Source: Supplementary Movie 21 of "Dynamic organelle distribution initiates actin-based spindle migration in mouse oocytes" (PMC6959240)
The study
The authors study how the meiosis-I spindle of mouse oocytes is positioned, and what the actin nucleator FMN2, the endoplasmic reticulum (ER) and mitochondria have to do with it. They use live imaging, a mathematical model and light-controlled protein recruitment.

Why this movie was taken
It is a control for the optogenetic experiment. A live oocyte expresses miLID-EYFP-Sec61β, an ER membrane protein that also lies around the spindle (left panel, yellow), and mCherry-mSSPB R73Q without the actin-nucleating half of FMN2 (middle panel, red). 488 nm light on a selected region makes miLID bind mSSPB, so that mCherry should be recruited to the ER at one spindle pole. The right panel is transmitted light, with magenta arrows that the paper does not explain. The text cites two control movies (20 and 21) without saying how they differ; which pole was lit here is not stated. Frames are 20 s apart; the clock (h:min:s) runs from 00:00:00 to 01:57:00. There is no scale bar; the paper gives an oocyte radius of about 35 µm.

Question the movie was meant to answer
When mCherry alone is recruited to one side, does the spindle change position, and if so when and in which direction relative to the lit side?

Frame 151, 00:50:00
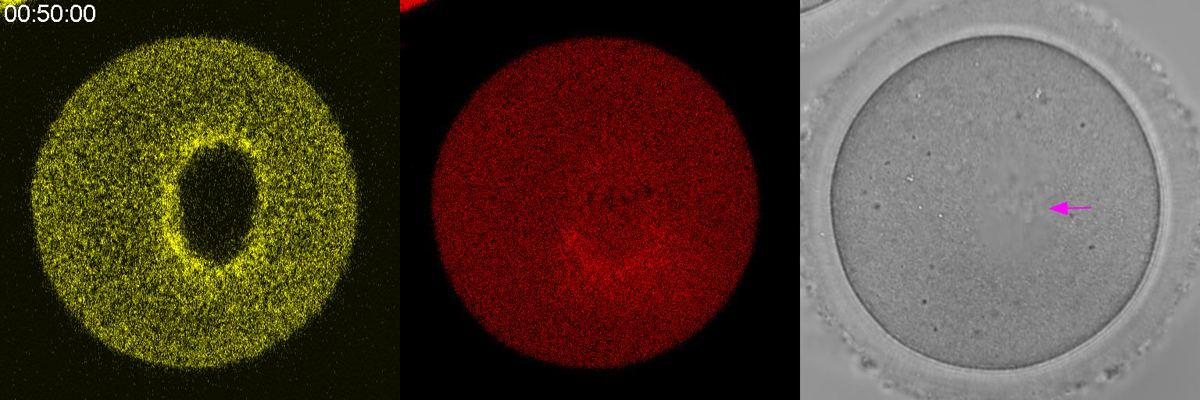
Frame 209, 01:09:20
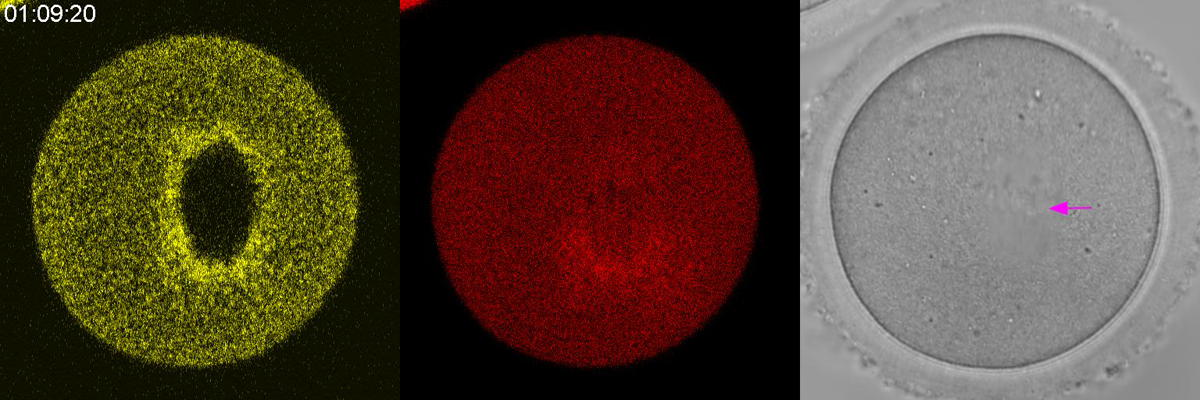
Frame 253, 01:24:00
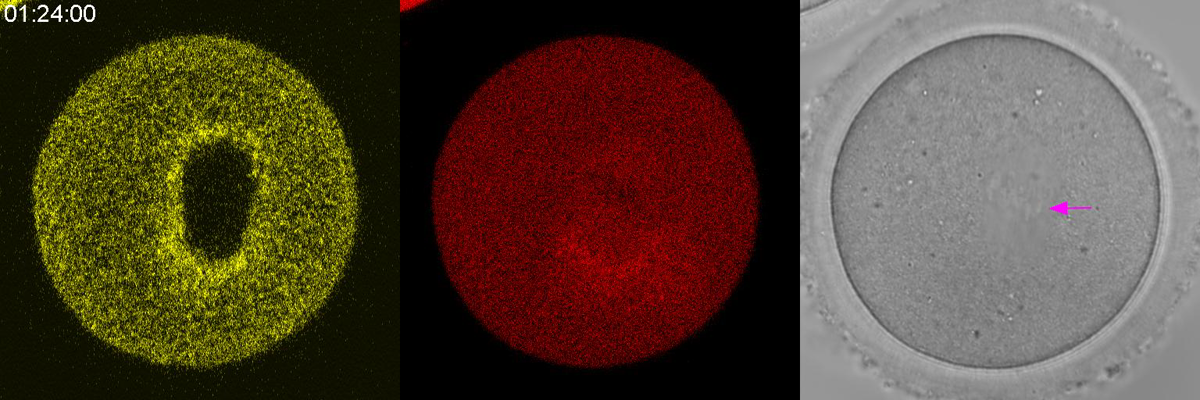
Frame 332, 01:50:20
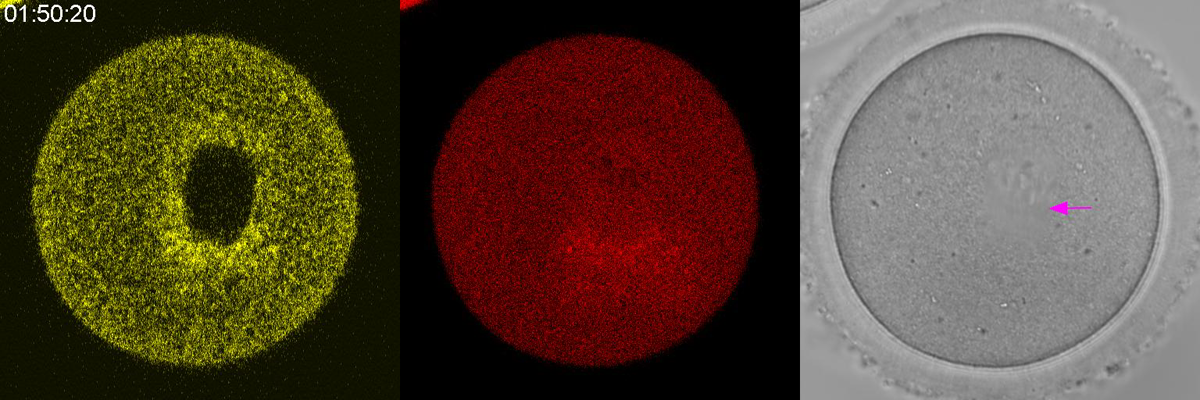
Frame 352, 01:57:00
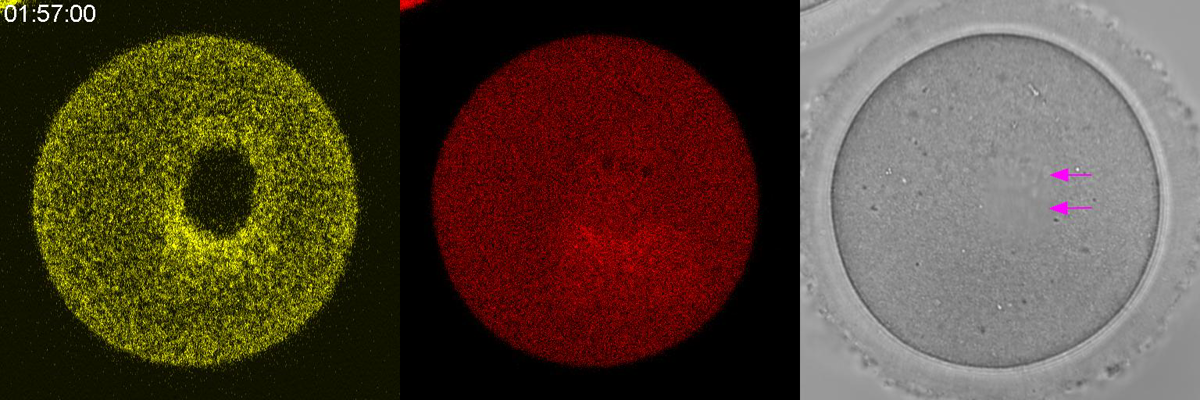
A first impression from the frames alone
Bivalents change from bars elongated along the spindle axis to short round bodies as migration proceeds. Seen: from about 00:46 to 01:17 the excluded bodies are bars elongated along the spindle axis. From about 01:26 to the end they are mostly short, round and fewer, set in an oblique row. Known: bioriented bivalents are stretched pole to pole, so their projected length depends on viewing angle. Inference: if the spindle tips out of the optical plane, bivalents should foreshorten together with the ER-free oval. That would be a tilt readout independent of the ER boundary. A real loss of tension, or sagging of the plate toward one pole, would look similar and would matter more biologically.

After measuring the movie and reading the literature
Late chromosome rounding is mostly one swapped body
In a mouse egg whose spindle is drifting off centre, the chromosome pairs look rounder on average late in the movie, but most of that average change comes from one of five chromosome positions, where a round body takes the place of a bar, with a smaller shortening elsewhere whose cause a single image plane cannot show.

Two tests this idea needs cannot be run: there is no z-stack to show tilt and no kinetochore marker to show tension. What follows concerns one oocyte in one plane.

In meiosis I, bivalents pulled toward both poles look like bars along the spindle axis. The first reader saw them become short, round, fewer and slanted late in the movie. On 11-frame averages the mean aspect ratio does fall, from 1.82 (frames 133-231) to 1.57 (frames 254-352), but it was 1.55 at frames 12-66. Injected bars were measured correctly early, midway and late. Bodies are mostly round only in the last 11 frames, and their number does not drop until the last two windows.

Following five positions separately changed my first reading. From middle to late, shape becomes rounder in 4 of 5 and longer in 1 of 5. One position, at the left end, supplies about five sixths of the net fall, because near frames 234-244 a dark round body appears over a fading bar. That the newcomer came from another depth is inferred. I had proposed general turnover of bivalents; the tracking does not support that, since the three middle positions stay occupied.

Those three shorten by 7-11%, while the ER-free oval shortens by 9% and narrows by 3%. This favours a modest tilt more than I first allowed. Against it, the right-end body lengthens, shape and oval length are unrelated over the whole movie, and before frame 200 they run in opposite directions. Lost tension is less likely: monastrol shortens bivalents by about 68% (PMC5665484), though with other markers, and a partial loss is not excluded.

The slanted row is real, but a slant of this size is also present at the start. Its slope follows the oval axis, yet the middle bodies never reverse their slope in the period means; the end bodies do. I therefore drop a rigidly rocking plate.

In the other movies, 0 of 3 show sustained rounding; 1 of 3 shows a passing dip.

The paper draws chromosomes as ellipses (Fig. 5d), and its supplementary captions show no such measurement. It states that chromosomes misalign in some wild-type oocytes, and its review file admits tilt in another oocyte. Most of the average change is thus a one-body swap, probably a sectioning effect. The small shortening of three bodies remains unexplained.

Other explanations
1. Modest out-of-plane tilt (about 25% as main cause, perhaps more for B-D alone). FOR: B, C and D vertical spread falls 11, 7 and 11% while the ER-free oval shortens 9% (108.5 to 99.2 px, middle to late) and its width only 3% (72.4 to 70.2); from fr 155 shape and oval length are positively but not significantly related (rho 0.43, p 0.07; 0.38, p 0.12); the authors admit a tilt in another oocyte. AGAINST: no relation over all 32 windows (rho 0.11, -0.02); reversed before fr 200 (-0.58, -0.65); lane E becomes more elongated (1.22 to 1.77), 1 of 5 against.
2. Real plate distortion or misalignment of some bivalents (about 12%). FOR: oblique row; bodies off the row; the paper notes misalignment in some wild-type oocytes. AGAINST as a late event: bodies off the row from fr 12-66.
3. Loss of tension (about 4%). AGAINST: lane shortening is 7-11% in B-D, whereas monastrol shortens biorientated bivalents by about 68% (PMC5665484; different marker). Partial loss is not excluded.
4. Noise, bleaching or general defocus (about 4%). AGAINST: injected bars measure the same throughout; outline radius steady.

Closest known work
PMC5665484 (opened at the tension passages) is the nearest opened: mouse oocyte bivalents shorten by about 68% in monastrol. Same: bivalent length as a tension readout. Differs: kinetochore markers, drug treatment, no migration. PMC6959240 (source, opened): tilt and misalignment mentioned, no bivalent shape. Not opened, titles and openings only: PMC7363986, PMC10598138 (bivalent stretch in mouse MI), PMC10329006 (4D chromosome tracking, C. elegans), PMC8448345 (MII spindle rotation). What is left as new: only a 7-11% in-plane shortening of three bodies in one oocyte, of unknown cause; not a finding that stands alone.

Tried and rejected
Segmentation over the whole ER-free region picked up background specks; repeated in a plate window. General turnover of bivalents: narrowed by lane tracking to lane A, possibly E. Rigid in-plane rocking of the plate: row slope does follow the oval axis (rho 0.69, largest of 32 circular shifts, so p cannot be below 0.03), but the three middle lanes do not reverse slope. Focus or noise bias: rejected with injected bars. Movie 22 oval length has an outlier (180.8 px) and was not used. Lane limits: E has a gap at fr 222-234, D at fr 22-62, and D and E jump by 10-22 px at several times between neighbouring bodies, so lanes are positions, not proven identities.

